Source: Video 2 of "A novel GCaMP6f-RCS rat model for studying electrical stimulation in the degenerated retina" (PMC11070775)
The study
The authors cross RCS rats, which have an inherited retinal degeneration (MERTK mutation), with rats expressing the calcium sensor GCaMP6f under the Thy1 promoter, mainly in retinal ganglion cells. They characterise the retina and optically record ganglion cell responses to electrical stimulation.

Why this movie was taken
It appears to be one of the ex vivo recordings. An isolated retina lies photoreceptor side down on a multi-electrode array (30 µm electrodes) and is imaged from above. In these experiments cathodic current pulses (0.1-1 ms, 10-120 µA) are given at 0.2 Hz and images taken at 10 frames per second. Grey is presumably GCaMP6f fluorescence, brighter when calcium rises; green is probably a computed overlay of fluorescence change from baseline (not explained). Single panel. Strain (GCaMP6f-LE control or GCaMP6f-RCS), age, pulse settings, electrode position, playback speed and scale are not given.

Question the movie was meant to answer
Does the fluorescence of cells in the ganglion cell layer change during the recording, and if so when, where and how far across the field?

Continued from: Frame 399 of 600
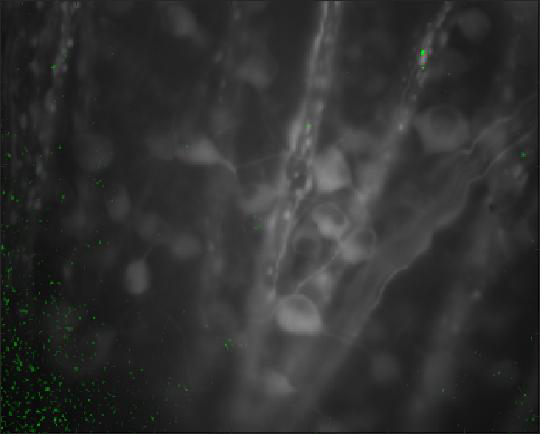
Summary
Ganglion cells are the retina's output neurons. Current can excite them directly, through bipolar cells or through their axons. Their spikes admit calcium, GCaMP6f brightens, and calcium clearance restores rest.

The movie marks twelve pulses, every 50 frames from 18 to 568, matching 0.2 Hz at 10 frames per second. All twelve are answered, usually one frame later. Peak extent rises in groups of three pulses: about 71, 49 and 55% of the field; 97, 88 and 86%; 96–97%; then 99%. The two companion recordings also step up at frames 168, 318 and 468, so stimulus strength was very probably raised there. Responses centre left of the central bundle; haze fades first, then discrete somata, with a compact one usually last at 20–34 frames.

Unmarked bursts begin near frames 6, 12, 29, 40, 61, 77, 88 and 99, with a faint one at 130 and an upper-edge one at 427. The largest, at 30, reached 92% of the field.

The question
Yes: ganglion-layer fluorescence changes. When is clear: after every marked pulse, plus unmarked bursts mostly before frame 131. From 468 the rise already shows in the marked frame, so mark and pulse are not exactly aligned. Where is fairly clear: left of the central bundle, plus upper, lower-right and far-right somata, resolved in frames 177, 227 and 328. How far is uncertain: signal reached the field edges, but saturation and blurred neuropil exaggerate spread, and scale and electrode position are missing. Mechanism and degeneration effects cannot be judged.

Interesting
First, some early bursts may be after-bursts. They follow pulses by 9–12 frames and repeat every 11 (18, 29, 40; 77, 88, 99), then fade, with the plump lower soma active in several but not in the first three evoked responses. An unpaired burst at 61 and isolated ones before the first pulse show that spontaneous firing also occurs. RCS retina can oscillate briefly near 2 Hz at advanced ages [PMC12112346]; this is slower, and the strain is unknown. Confidence is low to moderate; unstimulated controls and synaptic blockers would test it.

Second, duration follows stimulus step and cell. One upper-left soma stayed strongly lit for 9, 10 and 12 frames, then 15–17 from the step at 318, so stronger drive explains most of the lengthening; a small build-up within the first group is possible. The low soma beside the central bundle shortened in that same group. At 468 and after, the compact soma's plateau shortened, and it re-brightened near 491, suggesting a second burst. Raw traces with spike recording would test this.

Third, several persistent responders are dim at rest, while a fluorescent soma stayed silent. The compact cell and a dim far-right cell that clears in about 5 frames break the rule, so baseline alone does not set duration. Patch recording, ratiometric calcium imaging and subtype staining would help.

